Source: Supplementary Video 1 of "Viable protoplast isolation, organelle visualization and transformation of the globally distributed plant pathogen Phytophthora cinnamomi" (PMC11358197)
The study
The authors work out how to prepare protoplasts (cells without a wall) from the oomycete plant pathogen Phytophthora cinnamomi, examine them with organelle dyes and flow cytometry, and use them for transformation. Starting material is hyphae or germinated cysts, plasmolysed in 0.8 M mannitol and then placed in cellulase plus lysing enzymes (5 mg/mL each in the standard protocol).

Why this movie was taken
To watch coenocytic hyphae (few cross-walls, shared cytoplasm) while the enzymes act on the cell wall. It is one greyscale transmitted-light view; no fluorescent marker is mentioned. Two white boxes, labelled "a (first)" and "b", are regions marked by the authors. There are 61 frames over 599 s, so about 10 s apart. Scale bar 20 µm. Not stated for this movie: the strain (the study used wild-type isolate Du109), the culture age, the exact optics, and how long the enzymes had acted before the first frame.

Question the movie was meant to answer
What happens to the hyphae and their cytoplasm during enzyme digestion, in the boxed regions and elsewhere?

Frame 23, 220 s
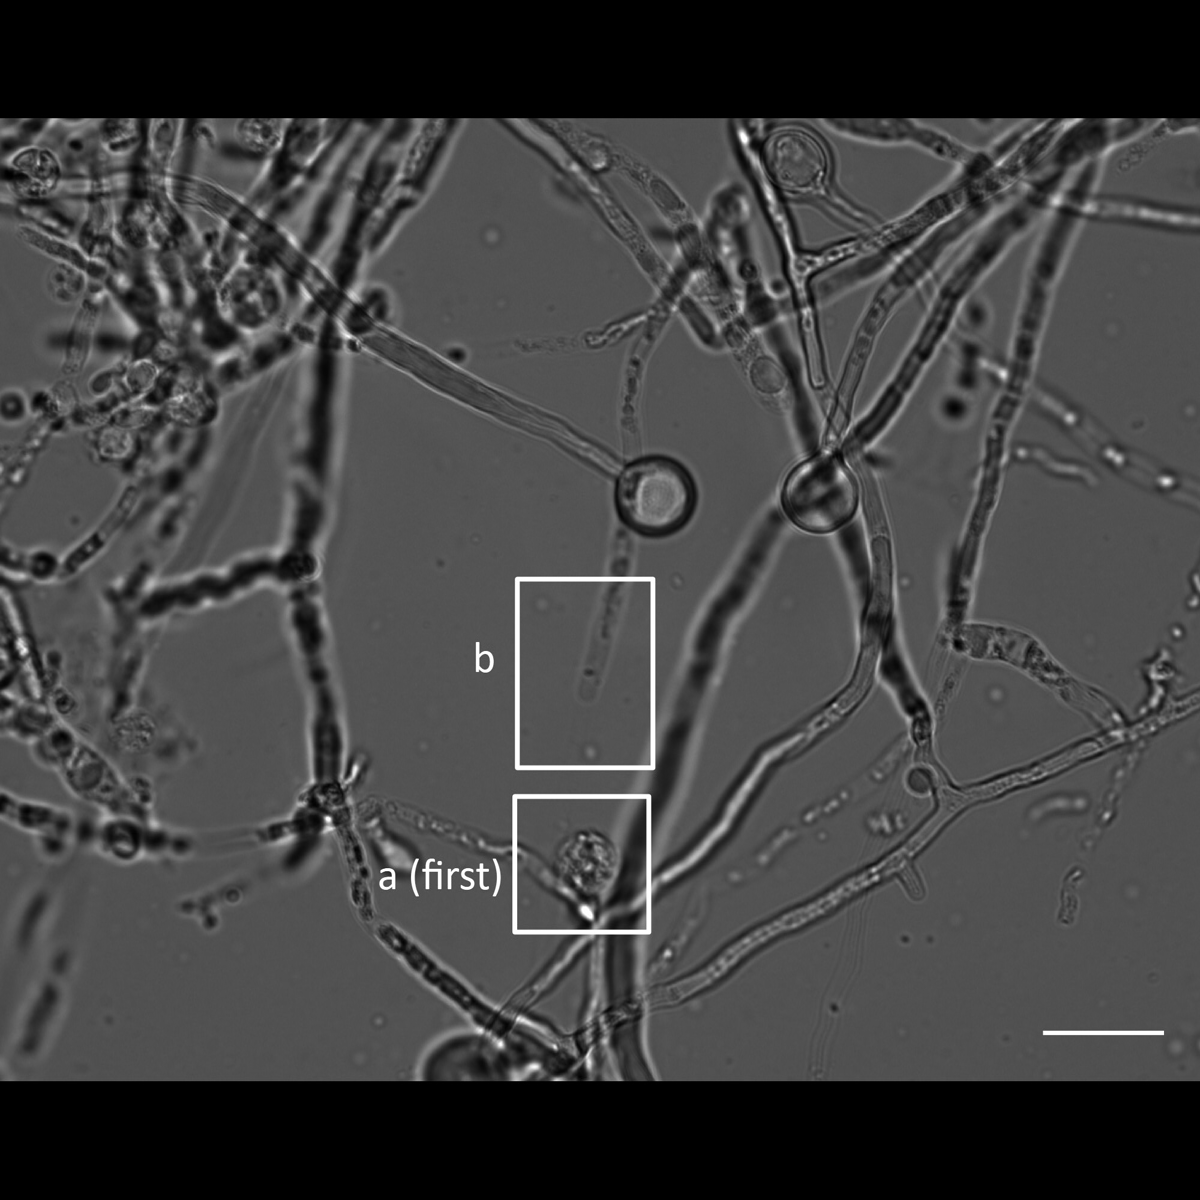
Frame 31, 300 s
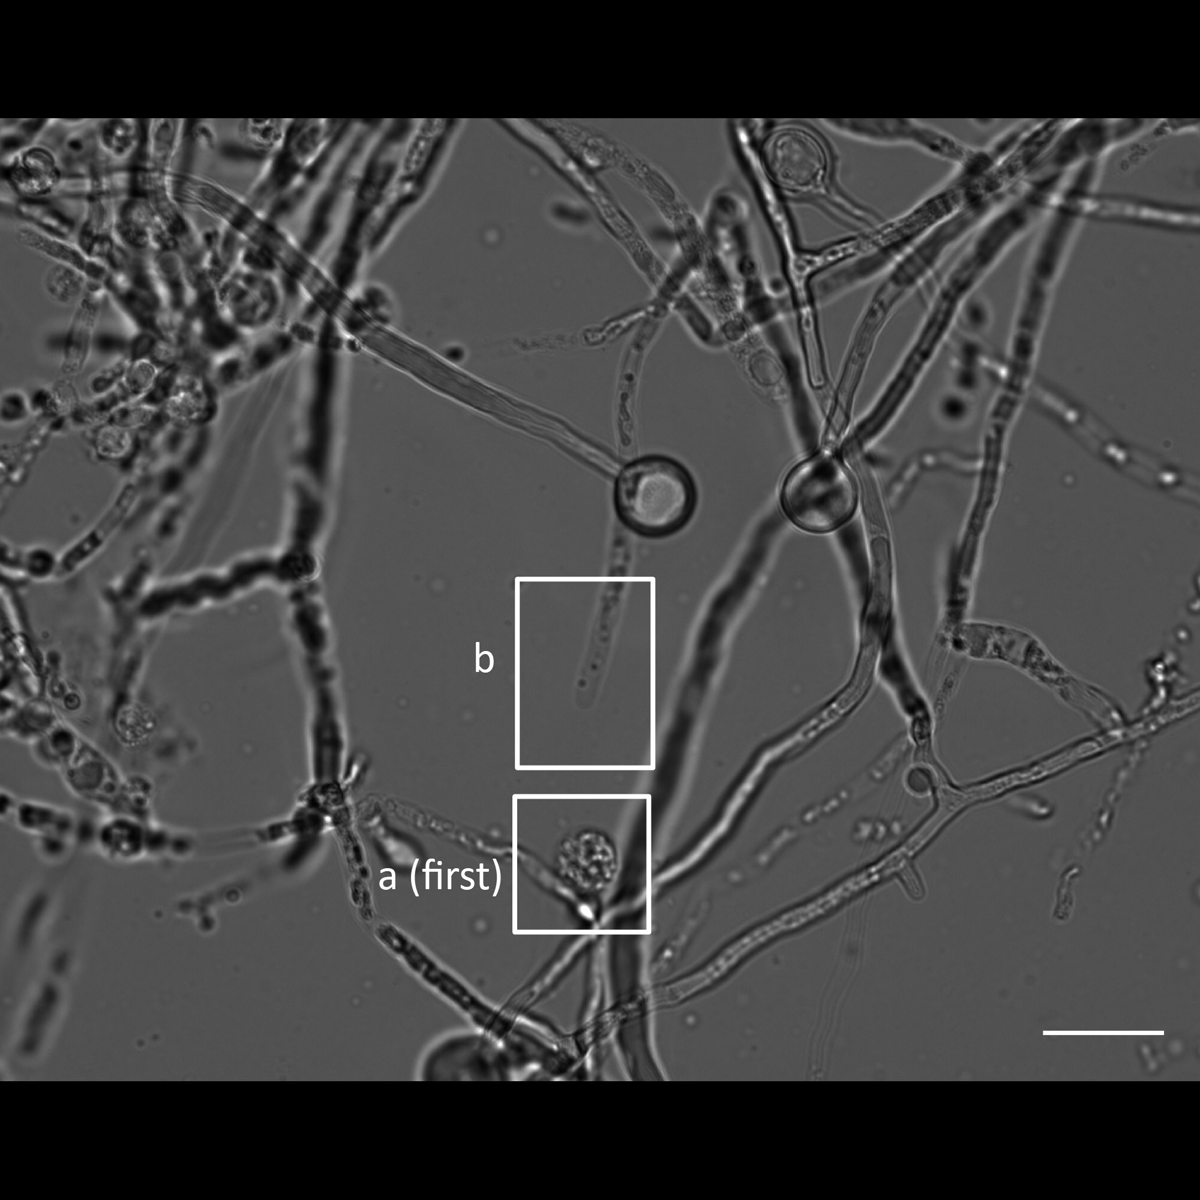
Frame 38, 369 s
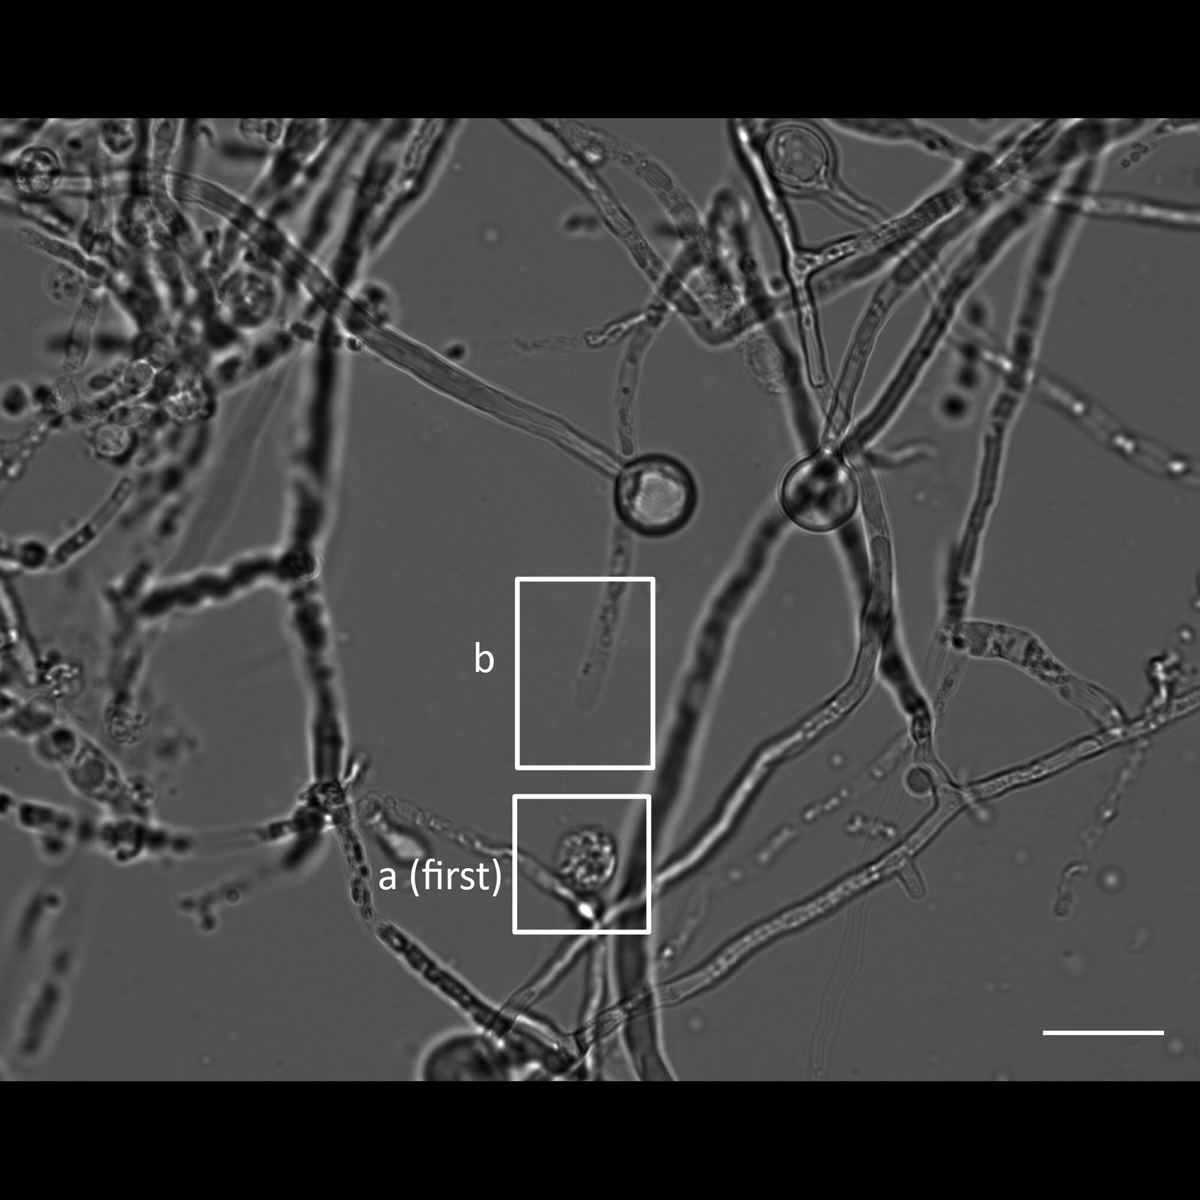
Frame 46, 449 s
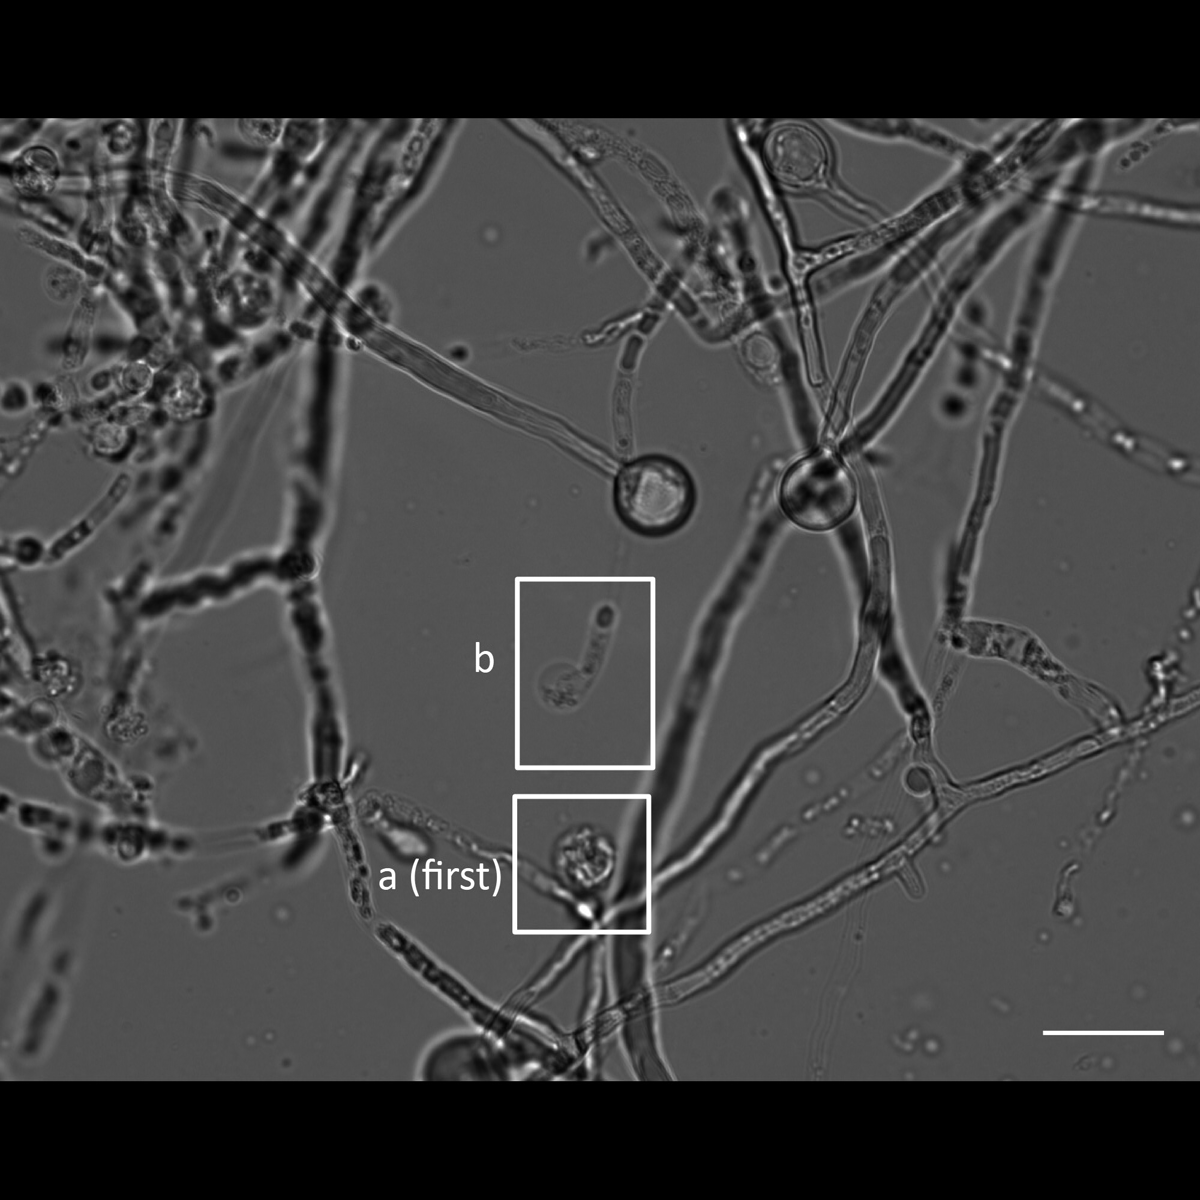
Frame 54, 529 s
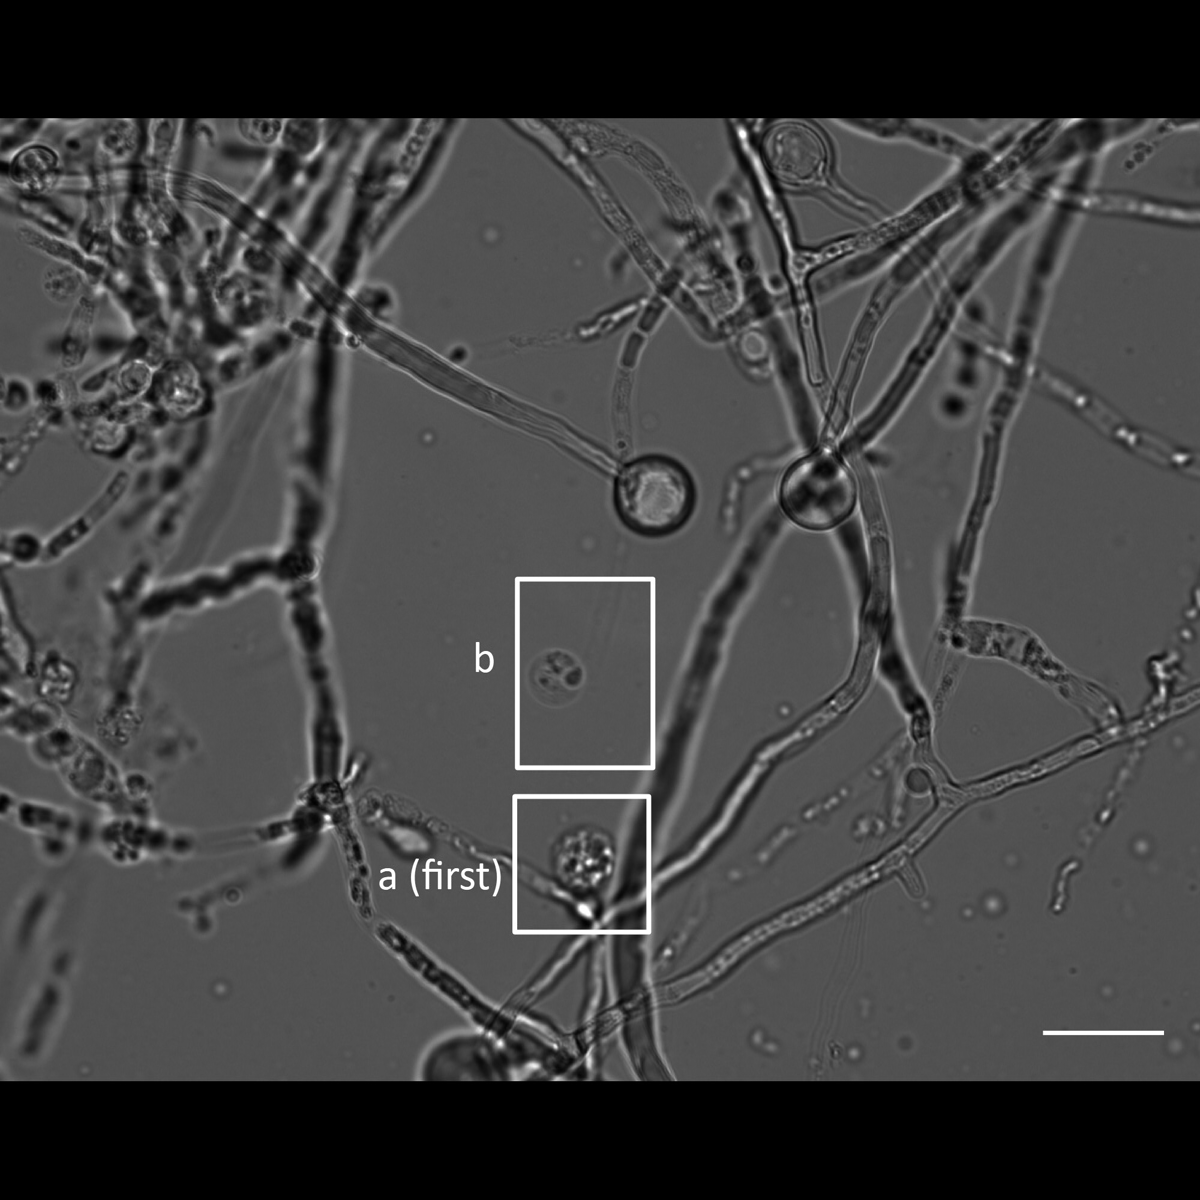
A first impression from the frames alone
The protoplast escapes through the side of the tube, behind its tip, after the column has pushed forward and stalled. Seen: the tip crept down the empty tube for several minutes and almost stopped. A shoulder then appeared on one flank at about 369-399 s and ballooned sideways at 409 s. Established: enzymes should attack the wall all along the tube, and the hyphal apex is often assumed to be the weakest point. Inference: the wall yielded where the membrane-bound column pressed on it, so release may need both enzymatic thinning and local contact or pressure. That would explain why empty or fully retracted stretches do not release. A pre-existing weak spot such as a branch site or old damage is the main alternative, and the opening itself is not resolved.

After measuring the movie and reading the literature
Protoplast leaves sideways as the tube ahead fades
In one water-mould filament being digested by enzymes, the living contents crept along the tube, stopped, and bulged out through the side about 5 µm behind their leading end, while the outline of the empty tube ahead faded almost from view.

What cannot be tested comes first: there is no wall stain, the opening is not resolved, and only one release (1 of 1) is recorded from before its start. Cause is therefore untested.

The event is real. In box b a rounded column of cytoplasm advances at 0.8-1.0 µm/min along a nearly empty tube, slows after frame 30 and is still (0.03±0.09 µm/min) in frames 37-41, after 4.9 µm. In those frames a shoulder grows on its left flank about 5 µm behind the tip. At 409 s it is a bleb, the former tip is drawn in within one frame, and the rest of the column separates upstream and drains in. Drift and focus do not explain this.

The first reader inferred that the wall yielded where the column pressed on it, so that release needs thinning plus contact. Thinning gains some support. The outline of the empty tube ahead faded before release (template amplitude 1.11 to 0.15; rms 0.75 to 0.25 with off-tube strips flat). Its lines did not broaden, as simple defocus would predict, and one control tube did not change. After release the tube behind was still visible, ending short of the exit. I infer uneven digestion, with escape near that border. Against this: one clean control only, a shrinking fitted line separation, a background rectangle that also changed, and a tip that stayed cylindrical, so some unseen wall probably remained there.

The need for contact or pressure is not shown. The tube ahead faded untouched, and the exit lies where the tip already stood at frame 1. Slowing came before a clear shoulder, which fits the reader's order, but full stall and shoulder coincide at 10 s sampling. Box a, apparently the same tube, also empties sideways, on the other flank, but from two arms and from before the movie began, so it neither confirms nor refutes a rule about advancing tips. A small earlier weak spot cannot be excluded, although none is visible.

The source paper reports protoplast formation in both boxes and calls the driving force unknown; the parts read and the figures opened say nothing of exit site or fading. The nearest paper opened cuts Phycomyces walls by laser: protoplasts leave at tip, middle or branch, less often when over about 6 µm from the cut. Left as new is one example during enzyme digestion in Phytophthora. A wall stain over many hyphae would decide the cause.

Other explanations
1. First reader's model, local contact or pressure needed besides thinning: about 20%, untested. For: advance, slowing and stall precede the bleb, and slowing begins before a clear shoulder. Against: the tube ahead faded with no cytoplasm touching it; the exit (axial about 100 px) is where the tip already stood at frame 1 (99 px), not where it pressed last; box a drains from two arms, with no single advancing tip, though its beginning is missing. That empty stretches release nothing is trivial.
2. Pre-existing weak spot (damage, branch, attachment): about 20%. None visible in averaged frames 1-37, but a small lesion would not be resolved.
3. The stall is a result of volume leaving sideways: possible for frames 37-41, which share both; not for the earlier slowing. Unresolvable at 10 s sampling.
4. Artefact for the release itself: under 5% (registered, focus steady, plainly visible). Artefact for the fading (local defocus or background): about 20%; lines do not broaden.

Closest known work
Nearest: PMC10999429 (opened). Laser cuts in plasmolysed Phycomyces release protoplasts from tip, middle, neck and side branch; release is less likely when the retracted protoplast is over about 6 µm from the cut; turgor and a cytoskeletal process are discussed. Same: exit through a local wall opening away from the apex, and nearness of the protoplast matters. Different: an artificial hole in a chitin-walled fungus, no digestion. Left as new: one time-lapse of sideways exit during enzyme digestion in Phytophthora, with the tube ahead fading beforehand.
PMC11952662 (opened): caption of Fig. 1a shows a P. agathidicida hypha being digested into protoplasts; exit site not discussed in the passages read.
PMC8287854 (opened): closely similar P. cinnamomi protocol; no exit site in the passages read.
Bartnicki-Garcia 1966 and Jahnke 1987, cited by the source, were not read, so older reports of sideways exit cannot be ruled out.

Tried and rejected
Global drift or focus as cause: rejected. Visible gap or branch at the exit beforehand: none. First tip tracker jumped to granules and gave false negative speeds; replaced. Two-sided wall matching behind the exit failed because the tube is offset there; replaced by right-wall rms.
Patch regression: 'ahead' fell only to 0.86, but the white box edge dominated the patch. With the box masked it fell 1.02 to 0.15 by frames 36-40. Against me: in the same masked test an off-tube rectangle just to the right also fell (1.03 to 0.05; split-half r 0.70), so part of that signal is background. The stricter test, profiles averaged along the tube with parallel off-tube strips, leaves the strips flat at 0.05-0.15 and the tube falling. The patch between the boxes was too noisy (split-half r 0.36). Three further patches meant as controls contained dense or moving hyphae and are unusable; two of them fell to 0.79-0.85 late.

